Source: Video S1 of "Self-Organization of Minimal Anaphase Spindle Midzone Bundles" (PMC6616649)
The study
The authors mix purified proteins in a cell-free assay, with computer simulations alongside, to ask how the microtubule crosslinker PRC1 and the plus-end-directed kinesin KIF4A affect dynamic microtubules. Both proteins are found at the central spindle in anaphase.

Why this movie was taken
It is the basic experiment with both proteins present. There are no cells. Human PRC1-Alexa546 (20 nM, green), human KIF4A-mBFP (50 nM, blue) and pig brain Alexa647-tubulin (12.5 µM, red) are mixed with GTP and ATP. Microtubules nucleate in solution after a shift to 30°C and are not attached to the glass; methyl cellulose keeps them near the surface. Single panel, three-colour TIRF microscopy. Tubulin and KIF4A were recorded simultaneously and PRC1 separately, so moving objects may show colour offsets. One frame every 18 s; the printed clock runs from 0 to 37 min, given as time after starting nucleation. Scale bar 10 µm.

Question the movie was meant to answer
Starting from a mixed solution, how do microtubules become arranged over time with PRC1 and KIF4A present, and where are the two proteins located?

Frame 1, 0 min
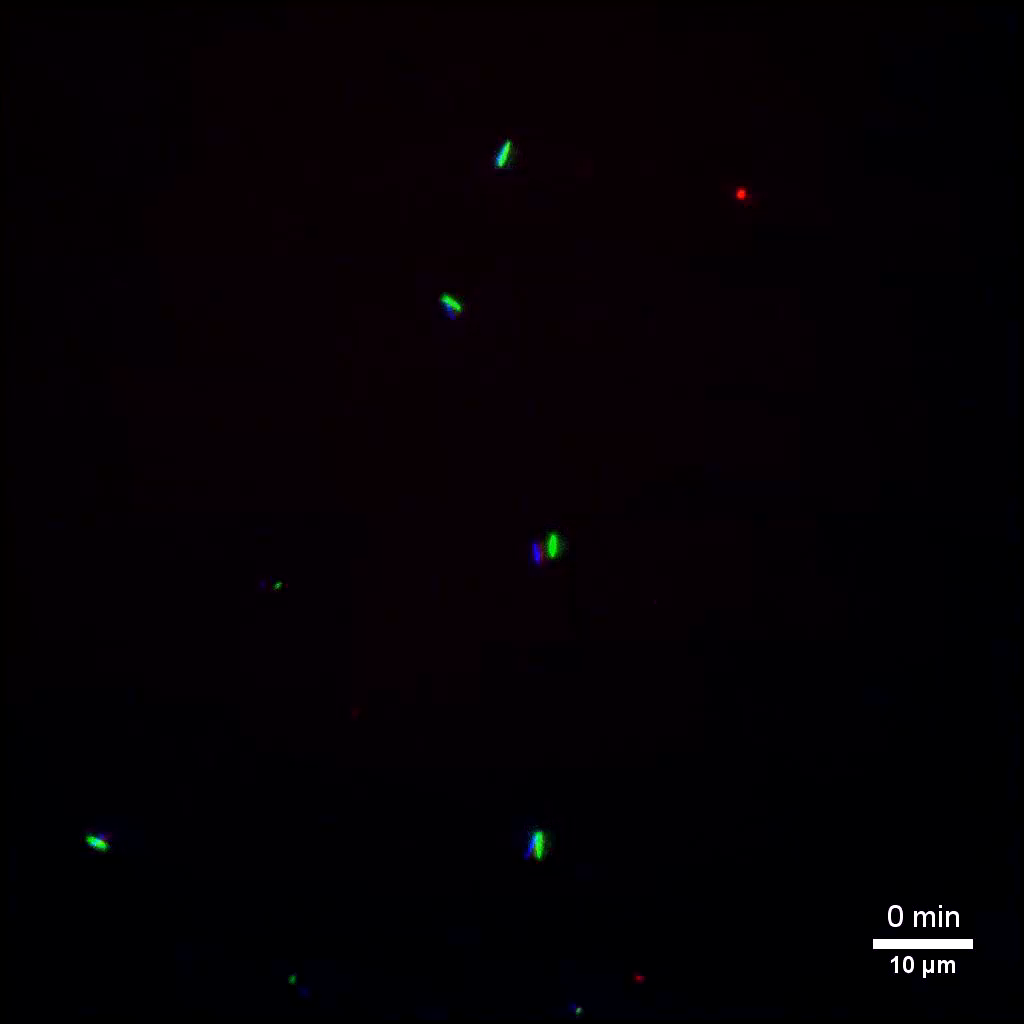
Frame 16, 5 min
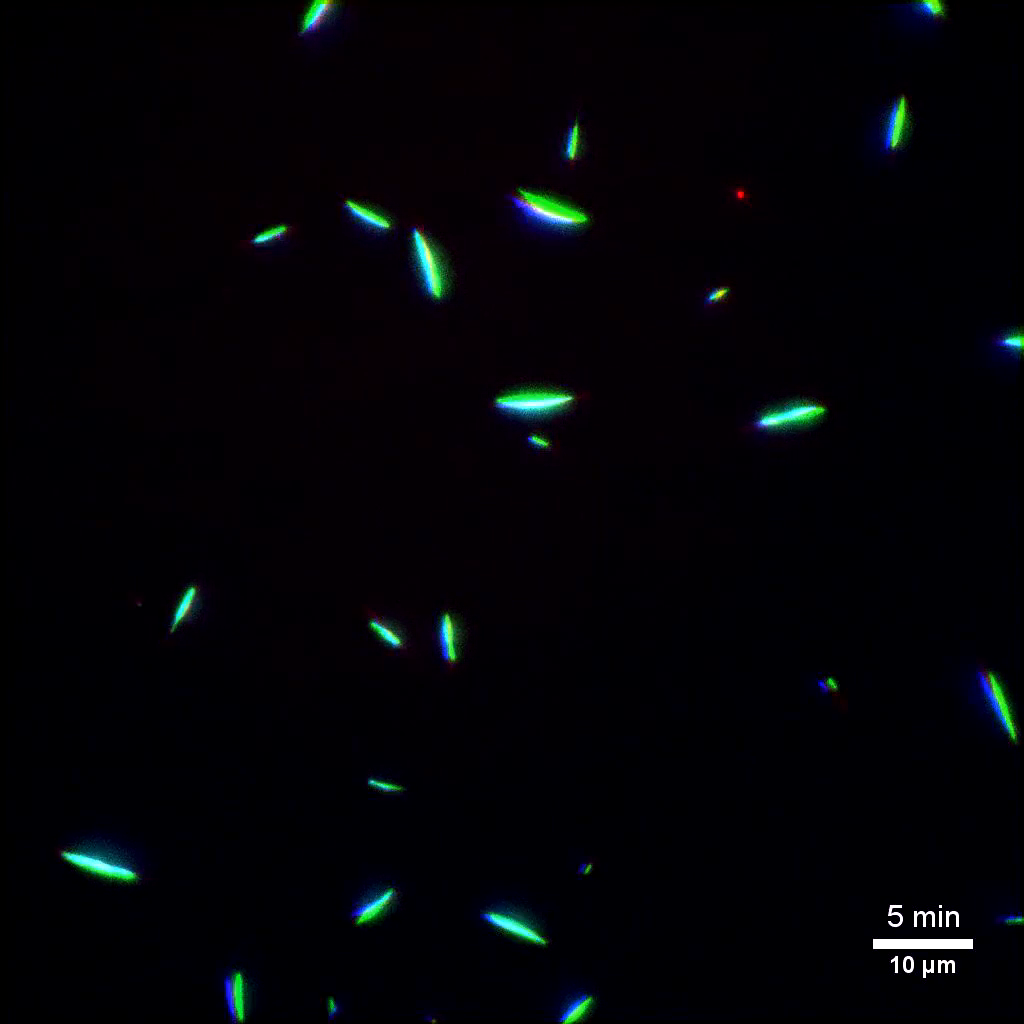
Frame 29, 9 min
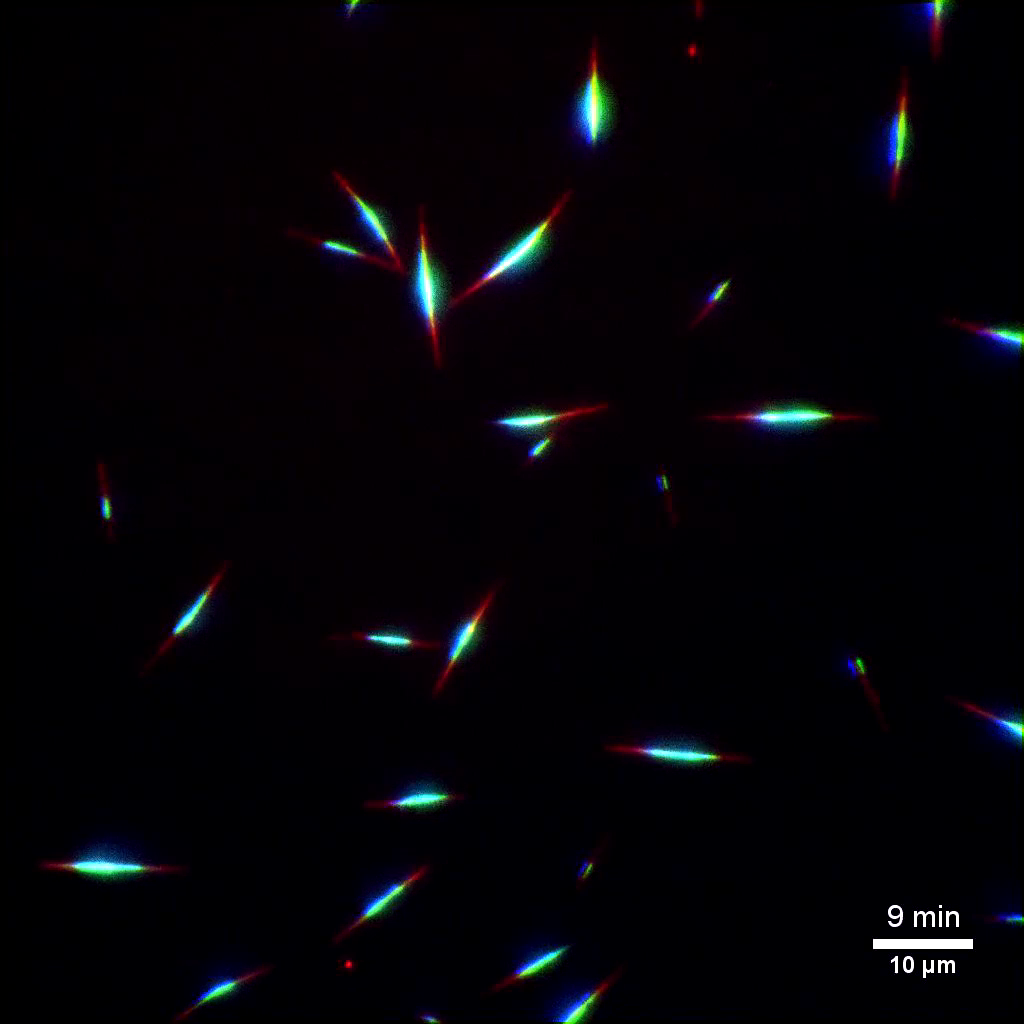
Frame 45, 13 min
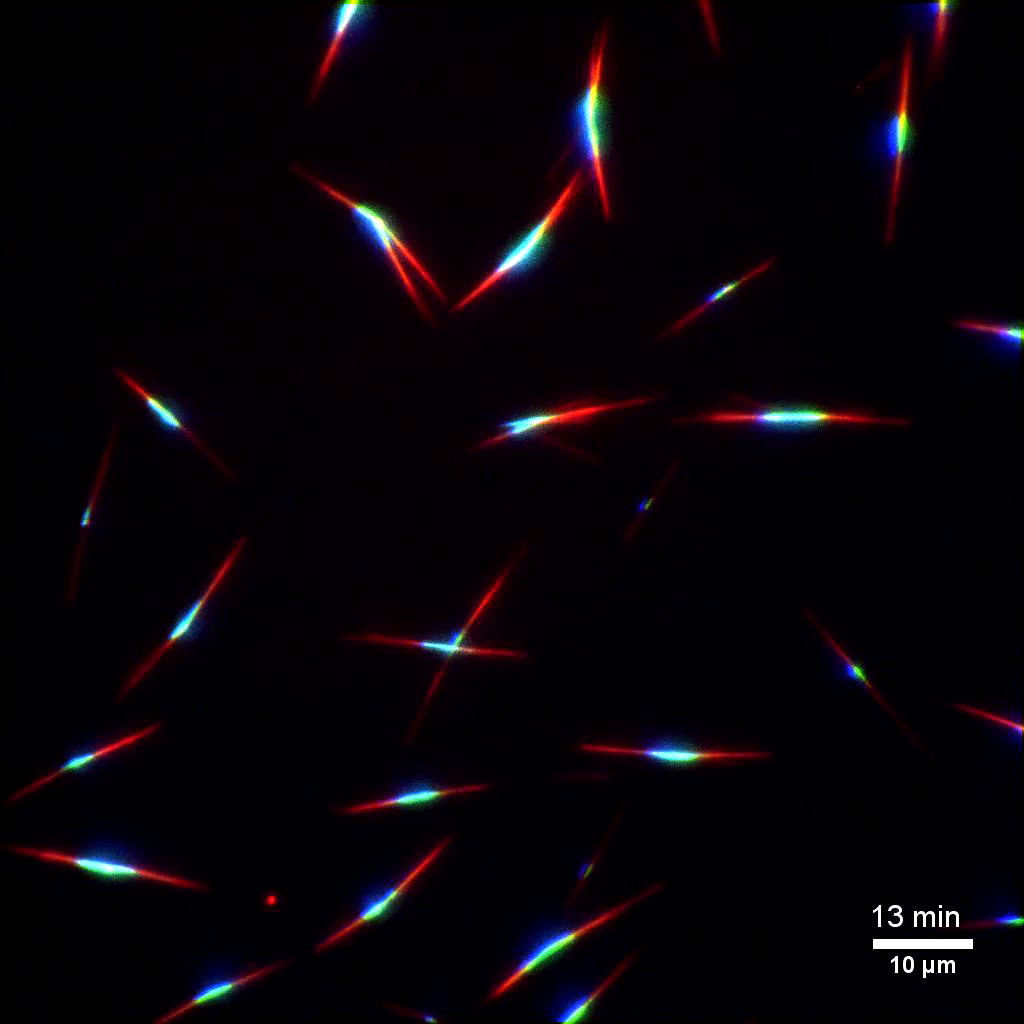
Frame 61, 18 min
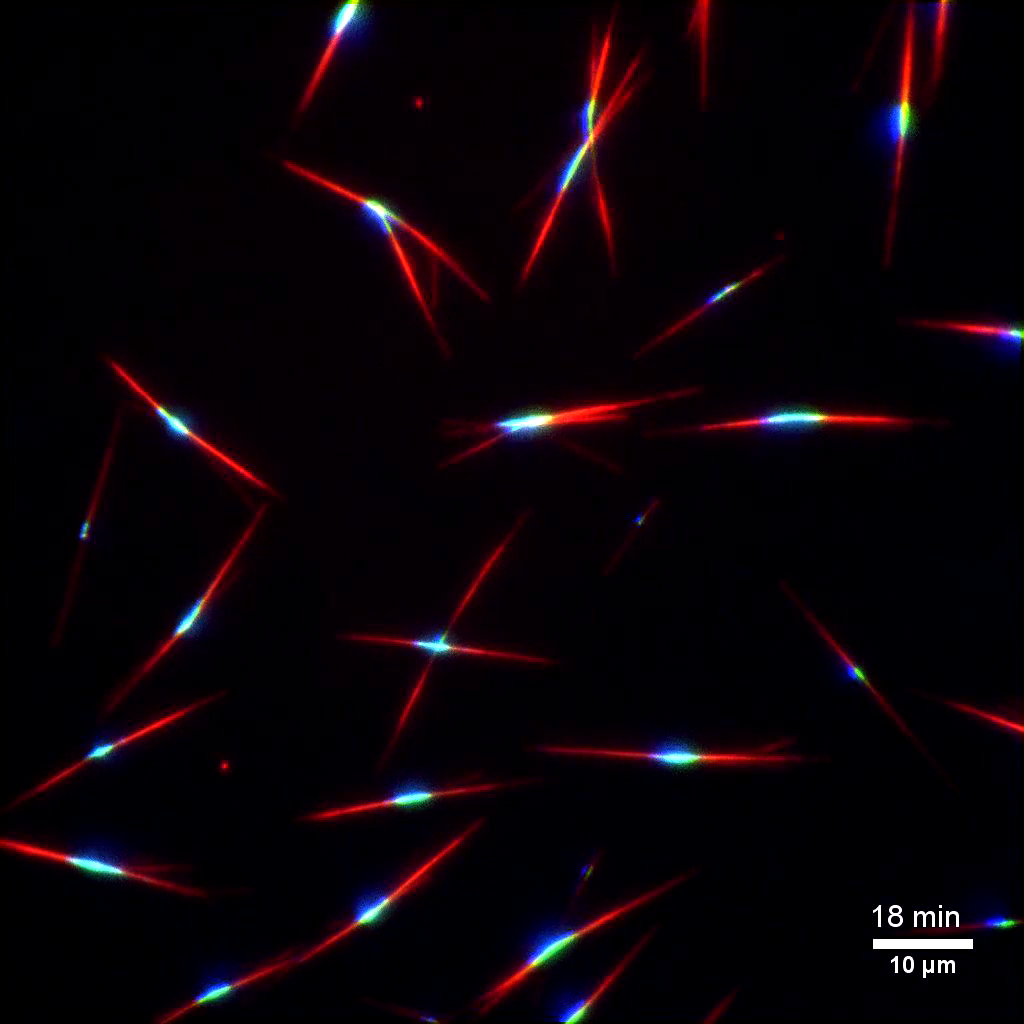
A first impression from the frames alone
Arms sprout almost synchronously in bundles of different age and size. Seen: through about 5 min PRC1 and KIF4A cover nearly the whole of every bundle. Between about 5.5 and 7 min tubulin-only tips appear on large old bundles and on small recent ones. Bundles first visible near 9 min already have arms. Inference: a per-bundle clock or critical length would stagger the onset, so a shared solution change is likelier. One candidate is free PRC1 (20 nM) or KIF4A being used up by growing polymer, so that new lattice is no longer coated. This would be a titration switch from 'coat everything' to 'mark the overlap only', with or without sliding.

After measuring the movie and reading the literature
Bare microtubule arms appear at nearly one time
In 13 microtubule bundles first seen up to about three minutes apart, crosslinker-free arms appeared at about the same clock time, and the few bundles that formed later carried less crosslinker than earlier ones of equal length, which fits a shrinking crosslinker supply that nobody has yet measured.

The cause comes first because it is untested: nobody measured free PRC1 here, and the movies cannot show it. What can be tested is timing and coating.

PRC1 first covers whole bundles, later only their centres. In the main movie 16 bundles started arms at a median of 5.1 min. For the 13 first seen after frame 1, onset did not follow first appearance: slope -0.21 (95% -0.56 to 0.31), where a private clock gives 1. A simulated age clock with detection noise almost never gave this. It is a gradual change. Bundles were already elongating at about 8 nm/s per end; the PRC1 coat stopped following them, so "sprouting" is slightly misleading.

Synchrony is not general. A second condition agrees (50 nM KIF4A, 10 nM PRC1: slope 0.18, n=21). At 5 nM PRC1 onset partly follows first appearance (0.51, n=16), and at 5 nM KIF4A the data fit an age clock (0.83, n=7). Two conditions could not be tested. In the main movie a strict tubulin threshold with a long-arm criterion also leaves an age clock open, and the end of PRC1 coat growth correlates with birth (rho 0.59).

The better evidence compares newly seen bundles of equal size. In the main movie PRC1 per tubulin is 4.65 in 11 early bundles and 0.96 in 3 late ones, 3 of 3 below every early one. In the second condition 17 of 17 late bundles lie below the early median (p 6e-6), also after removing near-saturated objects. The stricter threshold removes significance in the main movie (3 of 4 below the median, p 0.23) but not in the second (18 of 18).

A shrinking PRC1 supply explains both results, and bound PRC1 is near its maximum when arms appear in 6 of 6 conditions. Arms also form with PRC1 alone, so KIF4A exhaustion is not required for arms. But KIF4A on late bundles falls too, saturation affects totals, and a change in bundle architecture would look similar. I put depletion at about 60% for the two conditions with shared timing.

The paper shows the transition and plots its average on absolute time (Figs 1, 3, S2), explaining architecture by antiparallel preference and KIF4A arrest. It does not plot timing per bundle or early against late bundles in the figures opened (1-5, S1, S2). The nearest other paper opened, PMC6200392, uses preformed microtubule pairs.

What remains is a modest addition: a probable limiting-component effect that warns against reading early full coating as overlap length.

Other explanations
1. Paper's geometry alone: PRC1 marks antiparallel overlap, KIF4A stops plus ends, minus ends grow out. Certainly shapes the arms and is compatible with depletion. As sole cause of timing 20%. For: age-dependent onset in mmc4 5 nM PRC1 (0.51) and mmc5 5 nM KIF4A (0.83), and PRC1 coat break correlated with birth (0.59). Against: slopes near 0 in the main movie and mmc5 50 nM KIF4A; equal-size drop.
2. Visibility: faint arms pass threshold, display range and compression at about one time. 15%. For: result weakens at tubulin threshold 20 with a 2.5 um criterion. Against: median onset stays 4.8-5.7 min over four threshold sets; equal-size drop at similar tubulin signal, also without saturated objects.
3. Pure per-bundle age or length rule. About 5% in the main movie: simulated age clock rarely fits at standard thresholds, length at onset varies with CV 0.30. Not excluded in mmc5 5 nM KIF4A.
4. PRC1 photobleaching. Under 5%: bound total is flat over about 4-14 min while new bundles differ about five-fold.
5. Late bundles are landings with unknown history, or of another kind (for example more parallel microtubules). First sight is only a proxy for birth. Restricting to bundles first seen at 2.5 um or less gives 4 of 4 (p 0.057) or 13 of 13 (p 4e-5) late ones below the early median in mmc5, but no usable result in the main movie. A change in bundle architecture with time is not excluded.

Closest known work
Nearest opened: the source, PMC6616649 (read in several parts). Same: coated-to-armed transition, with average time course on absolute time. Left as new: the bundle-by-bundle timing (13 and 21 bundles) and the equal-size comparison; the depletion reading is inference.
Nearest other, PMC6200392 (passages opened): PRC1/Kif4A sliding of stabilised microtubule pairs; PRC1 highest in end-tags, lower in untagged overlap, lowest on single microtubules; solution ratio sets speed. Differs: no nucleating polymer; no running-down pool in the passages read.
Abstracts only, not opened: PMC3578873 (MAP65 bundles growing in vitro); PMC10367440 (MAP65/PRC1 condensates and asters).
Use-up of a scarce binding protein by growing polymer is general knowledge; searches in checks did not return this case.

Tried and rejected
Free PRC1/KIF4A from background: unusable. Ratio-based onset: short bundles cross it early; it goes against synchrony (onset SD 4.2 frames). PRC1 coat break as timing marker: noisy, correlates with birth, also against perfect synchrony. Multi-movie script returned nothing, rewritten. Objects first seen at 14-30 um treated as landings or merges, not births. Polymer per PRC1 at onset: suggestive only, since bundle number also rises with PRC1 and scaling is unknown. PRC1-alone equal-size comparison: only 5 small-bundle entries over time, PRC1/tubulin 1.3-1.5 early and 0.25 late, too few to use.

